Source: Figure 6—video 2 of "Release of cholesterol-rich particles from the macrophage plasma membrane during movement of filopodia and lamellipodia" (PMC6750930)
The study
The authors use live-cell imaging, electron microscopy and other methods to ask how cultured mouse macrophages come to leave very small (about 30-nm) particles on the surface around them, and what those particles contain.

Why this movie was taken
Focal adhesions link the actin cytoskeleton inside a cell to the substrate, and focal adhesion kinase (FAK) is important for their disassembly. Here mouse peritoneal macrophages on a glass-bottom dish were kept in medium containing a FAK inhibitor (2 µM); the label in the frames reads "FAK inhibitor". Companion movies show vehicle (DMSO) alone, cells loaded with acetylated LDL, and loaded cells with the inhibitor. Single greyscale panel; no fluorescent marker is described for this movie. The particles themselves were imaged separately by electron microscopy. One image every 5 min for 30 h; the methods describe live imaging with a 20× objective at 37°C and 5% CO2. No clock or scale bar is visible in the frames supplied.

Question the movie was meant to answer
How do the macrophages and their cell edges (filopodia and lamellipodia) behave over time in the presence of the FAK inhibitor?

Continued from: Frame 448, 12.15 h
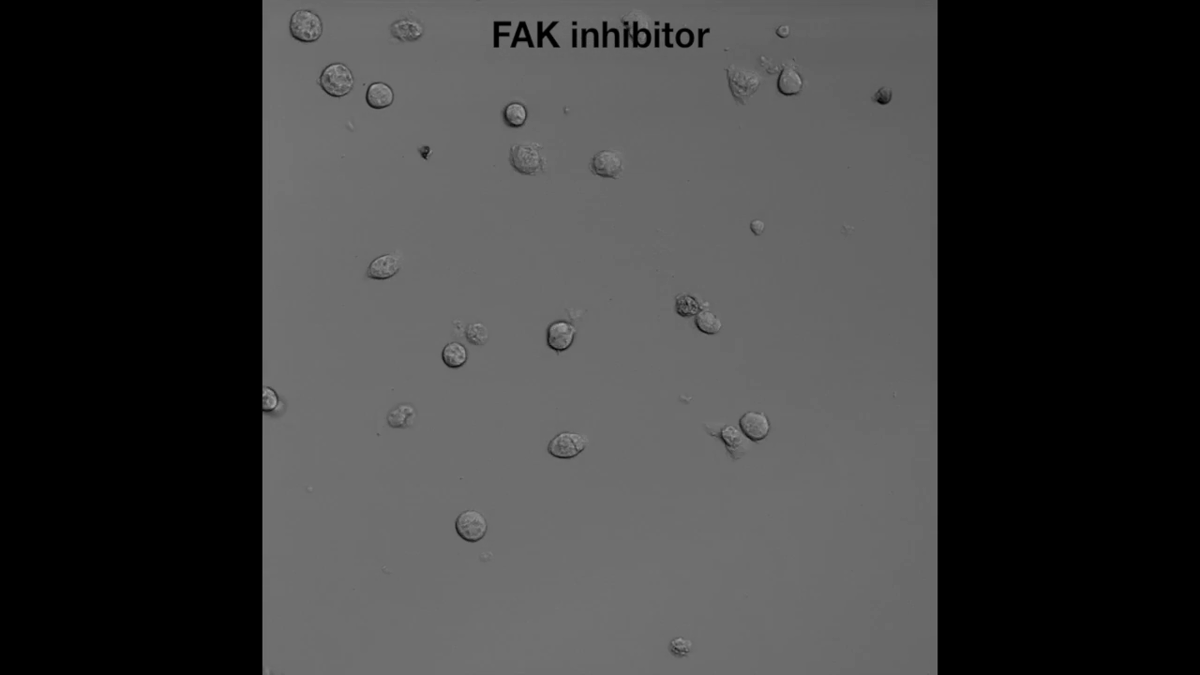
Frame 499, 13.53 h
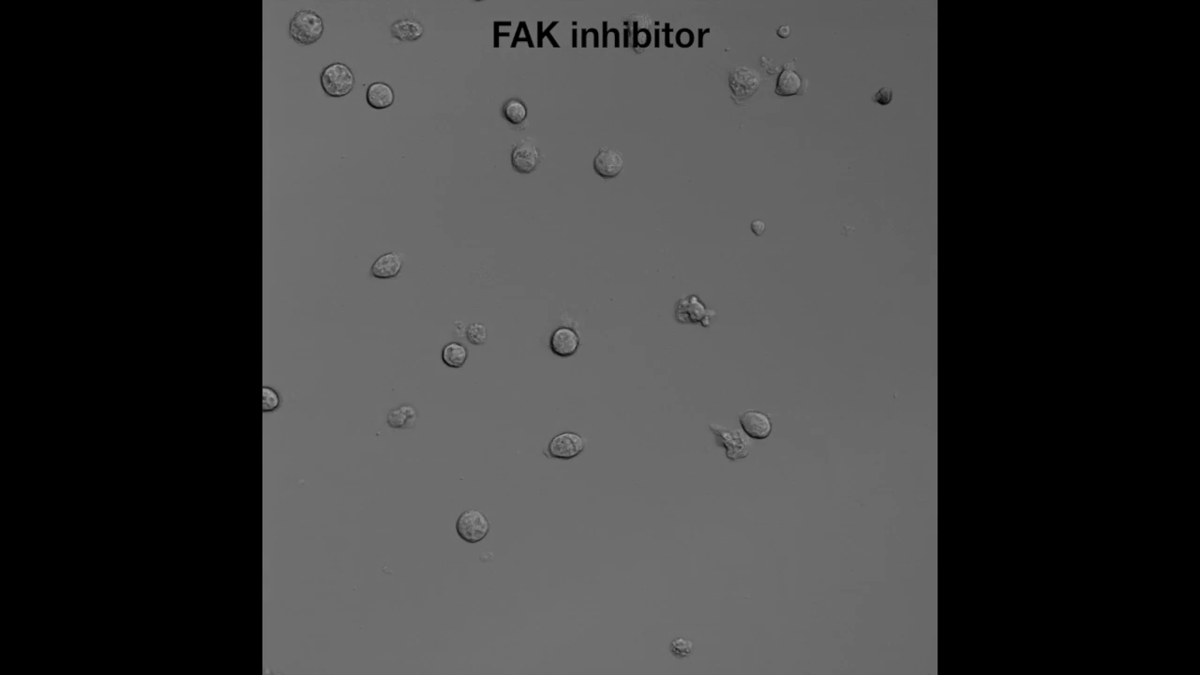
The lumpy macrophage of the touching pair now ruptures. It is still dark, granular and well defined beside its rounded partner at 13.37 h, but by 13.48 h most of its contrast is gone and a pale, flat remnant is left, as happened to the small sphere earlier. Many hours of increasing lumpiness therefore probably were degeneration, although no death marker is present. At 13.53 h the partner, with small knobs at its edge, lies over the remnant. It may have been pulled or have crawled onto the fresh corpse, perhaps to engulf it, or it may itself be blebbing; no phagosome marker separates these.

Elsewhere protrusions turn over without travel. Of the two fringed cells, one shifts its ragged lamella between sides until 13.32 h, and both carry much smaller fringes by 13.53 h, so their edges can still be withdrawn in the inhibitor. The flat, ragged cell loses its lower points. The ragged cell beside its rounder neighbour spreads and loses its distinct body, through either flattening or degeneration.

The earlier granular remnant stays faint and shows no visible protrusions for over an hour, as expected of a dead ghost.

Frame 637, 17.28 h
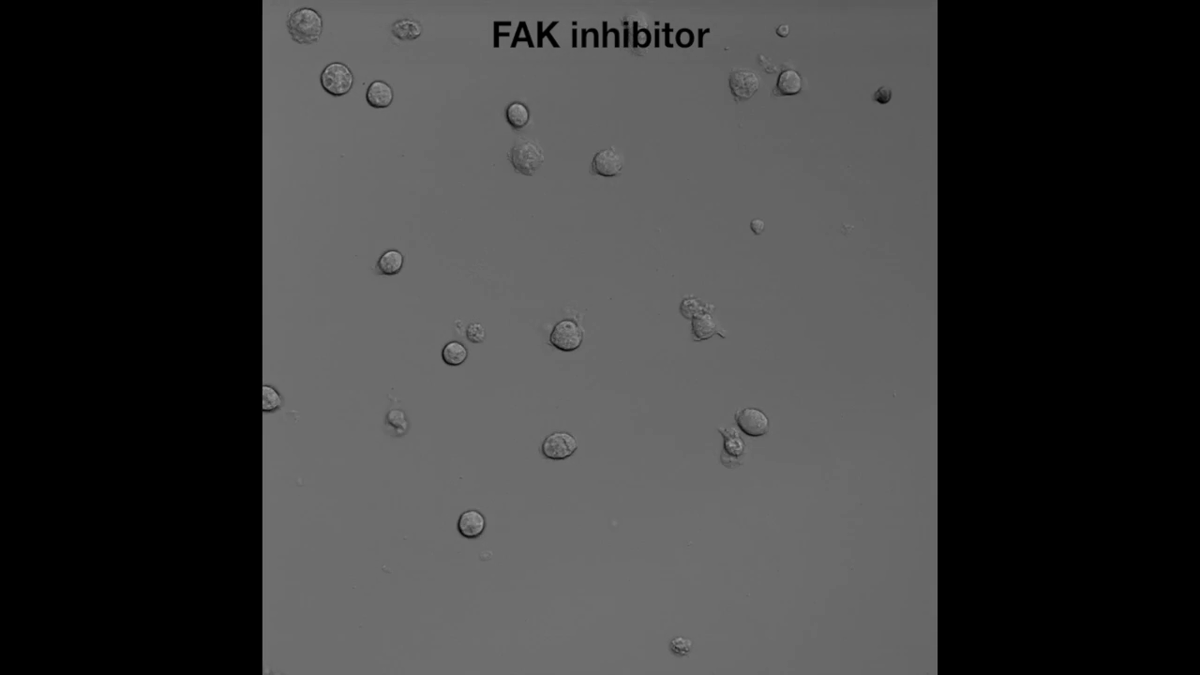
The smooth partner of the ruptured lumpy macrophage is alive: by 14.16 h it has slid off as an intact oval, so my suggestion that it was blebbing and shrinking was wrong. It has not engulfed the corpse, because the flat, granular remnant stays beside it, unmoving. The partner remains in contact, becomes irregular and by 17.28 h extends a thin process away from it.

The ragged cell beside its rounder neighbour regains a distinct body by 16.03 h, with a lower lamella, favouring reversible flattening over degeneration. One formerly fringed cell spreads a ragged margin again from 14.16 h, draws it in and spreads it once more, while the rounded cell above it goes blurred and bright at 14.78 h, then refocuses, probably lifting briefly on weak attachments.

Other cells contract: an elongated one rounds up, and another becomes smaller and more refractile. The central round cell keeps fine strands on one side, either filopodia or retraction fibres. Actin dynamics and release therefore persist in the inhibitor, with little travel. The granular remnants of both ruptured cells remain inert, as expected of dead ghosts.

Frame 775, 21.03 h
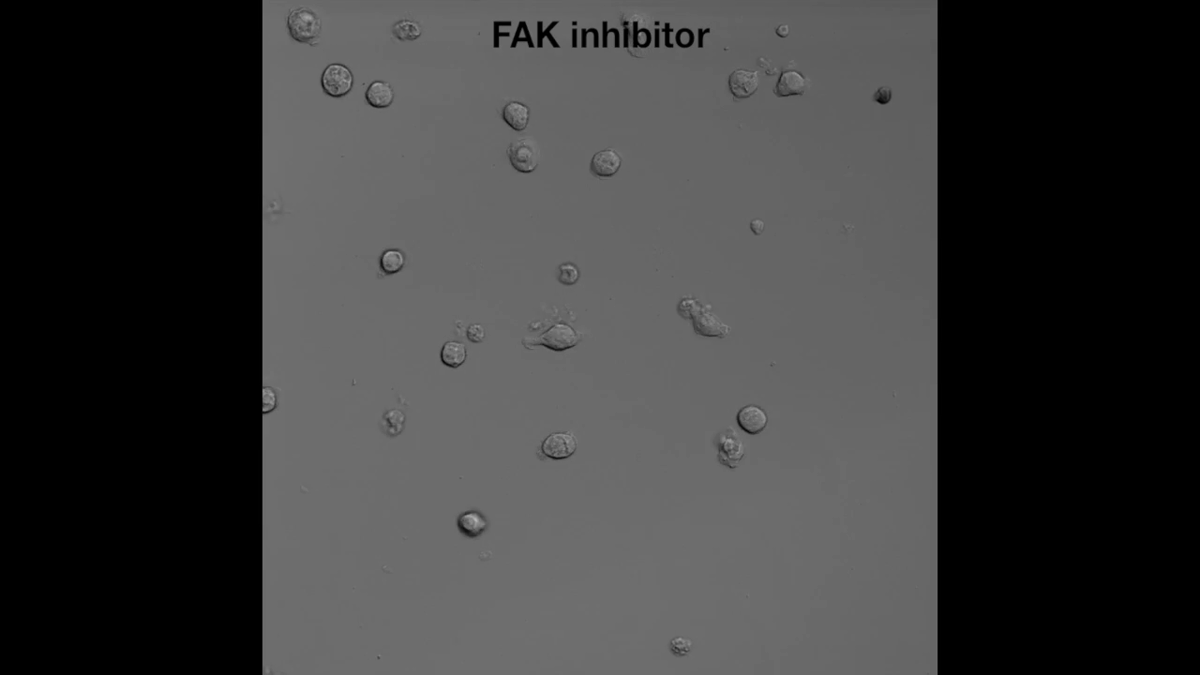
Several rounded macrophages regain polarity in the inhibitor, though still with little travel. The central cell flattens on one side by 18.53 h, becomes lens-shaped by 19.78 h and by 21.03 h has a sideways process with a small terminal lamella. As its body draws back slightly, the ragged strands behind it stay on the glass and look increasingly separate from it. This favours retraction fibres and adherent membrane left behind over the filopodia I also considered; contraction has probably pulled the body away faster than those adhesions let go. Whether thin membrane still joins them is unclear.

The lumpy cell's partner withdraws its thin process by 17.91 h, then elongates away from 19.16 h without breaking contact. The fringed cell I said kept its margin instead contracts, re-spreads around 19.78 h and contracts again, so its edge is cycling.

A small round cell appears above the central cell by 19.78 h, first blurred and then sharper, probably settling from the medium rather than arising by division.

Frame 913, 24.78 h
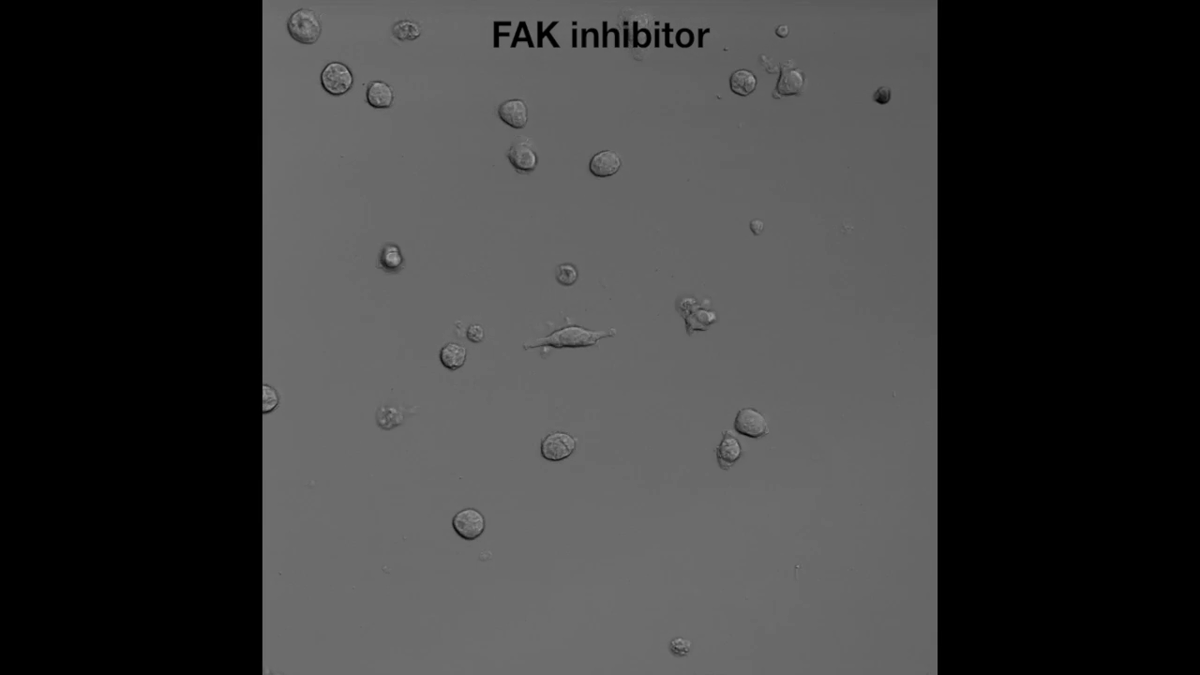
The central macrophage develops two opposed ends and is stretched between them, gaining length rather than travelling. Its sideways process shortens by 21.66 h and regrows from about 22.91 h. By 23.53 h the opposite end has a process too, making the cell a long spindle with small expanded tips. Both tips then hold almost in place, one drawing in slightly by 24.78 h. Two competing protrusions pulling on persistent adhesions would explain this. It need not reflect FAK inhibition, because a macrophage in the companion vehicle movie also stays stretched between two holding tips, for about a day.

The strands behind it dwindle to a few specks, so I overstated how firmly they were left behind: some were probably still joined and withdrawn, though detachment would look similar.

The partner beside the lumpy cell's remnant contracts, elongates again around 23.53 h, then compacts without separating. The ragged cell beside its rounder neighbour also alternates between spread and compact, ending with a distinct body and lower lamella. A small, refractile cell becomes broader and less refractile, consistent with gradual re-spreading. Contractility and edge remodelling therefore persist after a day in the inhibitor.

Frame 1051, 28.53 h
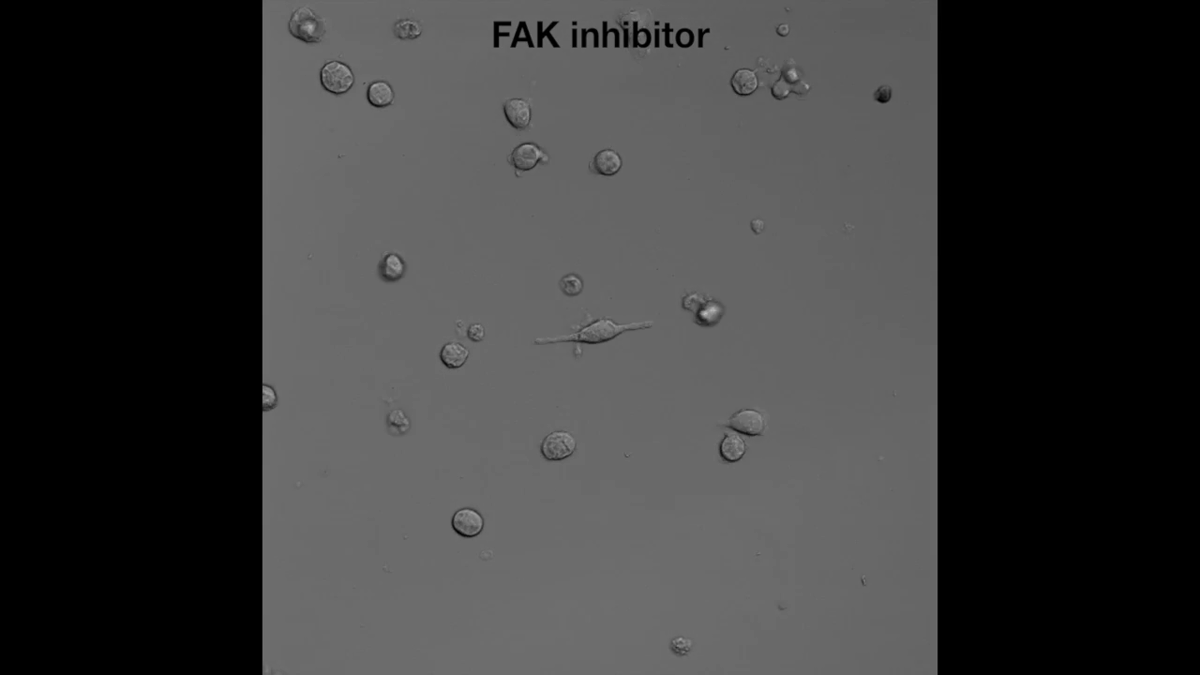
Slow directed creeping replaces the near balance between the central macrophage's two ends, because one end now extends faster than the other lets go. The leading process lengthens in steps, with small retractions, and the body follows it. The trailing tip slips forward only a little overall, but the trailing process is not a passive tether: at 28.26 h it is almost gone, and within about ten minutes a thin process reaches back again, thickening by 28.53 h. The rear therefore lets go briefly and regrows, or thins below what the contrast can show and refills. Actin assembly at the front and contraction of the body probably outrun net rear detachment, so the spindle grows longer. Small side projections appear farther along with the body, so at least some of what I took for detached specks was probably still joined, or has been replaced by new processes.

Other cells keep cycling. The lumpy cell's partner spreads raggedly, compacts by 27.91 h and is refractile at 28.53 h, possibly lifting off the glass. The long-rounded neighbour of the ragged cell tapers into a process by 26.66 h, while the ragged cell later withdraws its lower lamella. Another cell, rounded at 27.91 h, has thin, flat sheets at its base by 28.16 h and thicker smooth lobes at 28.53 h, so lamellae around a contracted body are as likely as blebs.

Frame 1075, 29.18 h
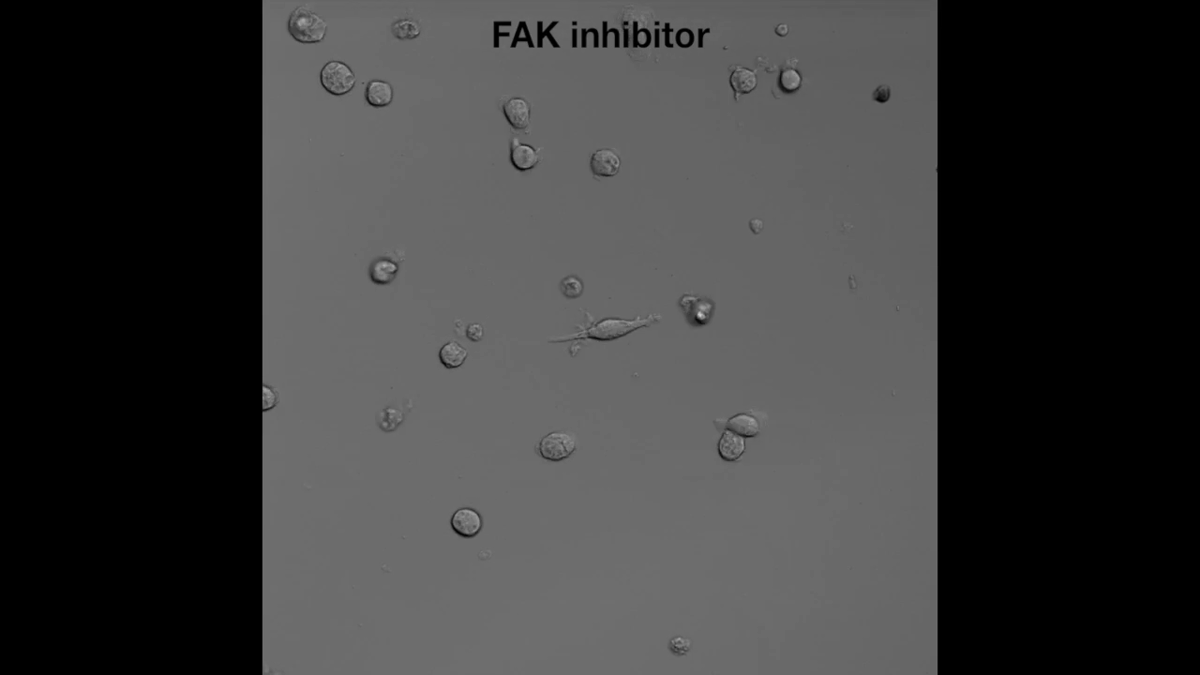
Rear release now catches up in the central macrophage, so the cell shortens as it creeps. Its front gains little ground while the body keeps advancing into the leading process. The trailing tip holds until 28.90 h, then jumps forward by 28.95 h; a thin strand is faintly visible farther back by 29.02 h and is clearer at 29.13–29.18 h, either regrown or too fine to see at first. Myosin tension probably overcame most of the rear adhesions abruptly. Unlike the last interval, the side projections stay almost in place as the body passes, and the lower one now looks nearly detached. They are probably retraction fibres or adherent membrane fragments.

The lobed cell keeps reshaping its flat lobes through 29.13 h, then becomes a compact, smooth sphere by 29.18 h with only a faint fold of sheet beside it. Rapid withdrawal of lamellae, reversible blebbing or apoptotic contraction could explain this. Another refractile cell turns two-lobed around 28.86–29.08 h and rounds again without dividing. The lumpy cell's partner stays refractile and partly out of focus but in contact, so it has not lifted away.

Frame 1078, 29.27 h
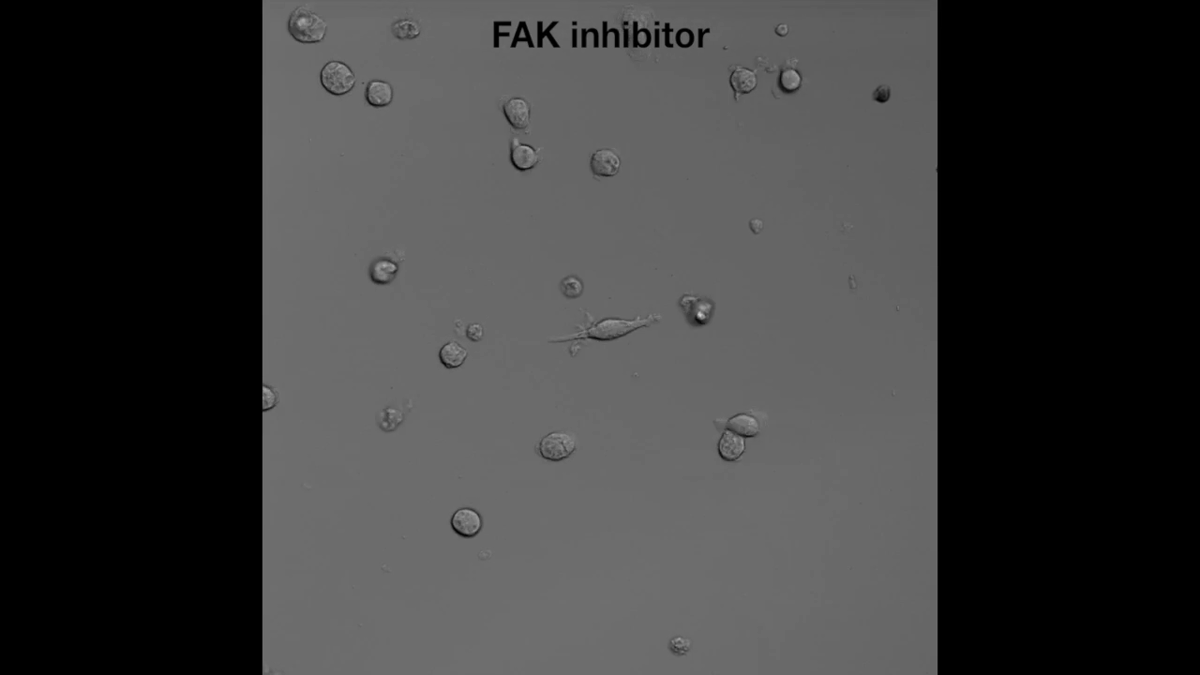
No macrophage visibly changes here because the movie shows the same acquired image again: each five-minute exposure is held for about three movie frames, and even the finest fringes match. The central cell's front, body, rear strand and side projections, the refractile partner beside the lumpy cell's remnant, and the rounded cells are all as they were.

No pause in actin assembly or contraction can be inferred, because no new moment of the cells' activity was recorded. The picture so far is therefore unchanged: edges still extend and withdraw in the inhibitor, the rear releases late and sometimes abruptly, and most cells are compact with little travel. How much of that is due to FAK inhibition depends on comparison with the vehicle movie.

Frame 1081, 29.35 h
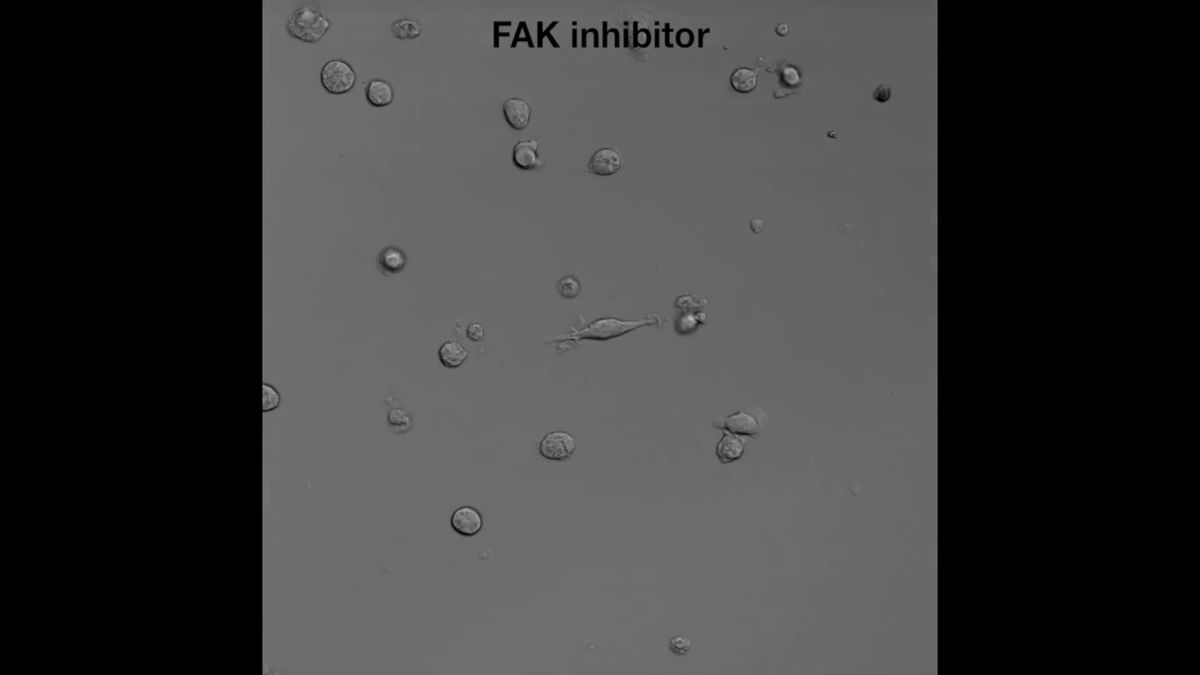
The macrophages are still active after more than 29 h in the inhibitor, with edges and bodies changing between successive images.

The central cell now loses ground. Its front tip shrinks to a small knob at 29.29 h, then flares into a little lamella by 29.32 h without gaining distance, while the body slips slightly back toward its anchored rear strand. Both side projections shift rearward with it, and the lower one now lies against the strand, so they are probably still joined to the cell and not the near-detached remnants I described. Traction at the front has probably weakened relative to tension from the rear.

Elsewhere, the refractile partner of the lumpy cell swings to a new position and shows a small round knob at its side, while the ragged, pale material next to it is the corpse, not a fringe of the partner. This fits a weakly held cell that is blebbing reversibly, though death is not excluded. The compact cell in the upper field puts thin flat sheets out from its base and partly withdraws them, and the tapered neighbour of the ragged cell changes its short process: edges turn over quickly, with little travel.

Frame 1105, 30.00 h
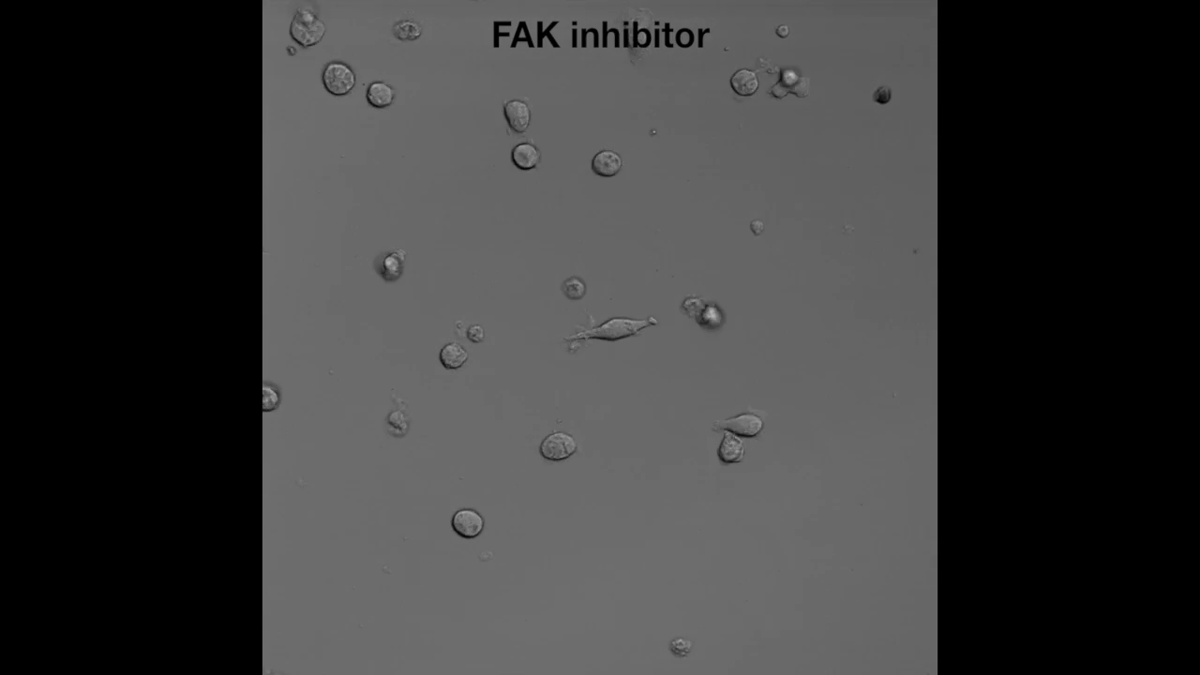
The central macrophage's rear lets go again, this time without a matching gain at the front. Its front lamella collapses to a narrow tip by 29.46 h and then remains a small knob, while the trailing strand holds until 29.89 h. Between 29.89 and 30.00 h that strand shortens abruptly and the body shifts forward, so the spindle becomes shorter. Stored actomyosin tension probably overcame the last rear adhesions, although this strand has faded and reappeared before. Both side projections move forward with the body, supporting their being still joined to the cell. The rearward slip I described earlier was therefore only temporary.

Other edges remain active. The lumpy cell's partner stays refractile, partly out of focus and in contact with the pale remnant, and its lobes and bright knob change from image to image, as in persistent blebbing or swaying on a small attachment. A formerly fringed cell in the upper field loses its side projection and becomes smooth and round, whereas a refractile one nearby keeps extending and withdrawing flat sheets, with one on each side at 29.89 and 30.00 h. After 30 h in the inhibitor, release is delayed and jerky but not abolished; vehicle-treated macrophages also hold their tips for long periods, so the delay itself cannot be credited to FAK.

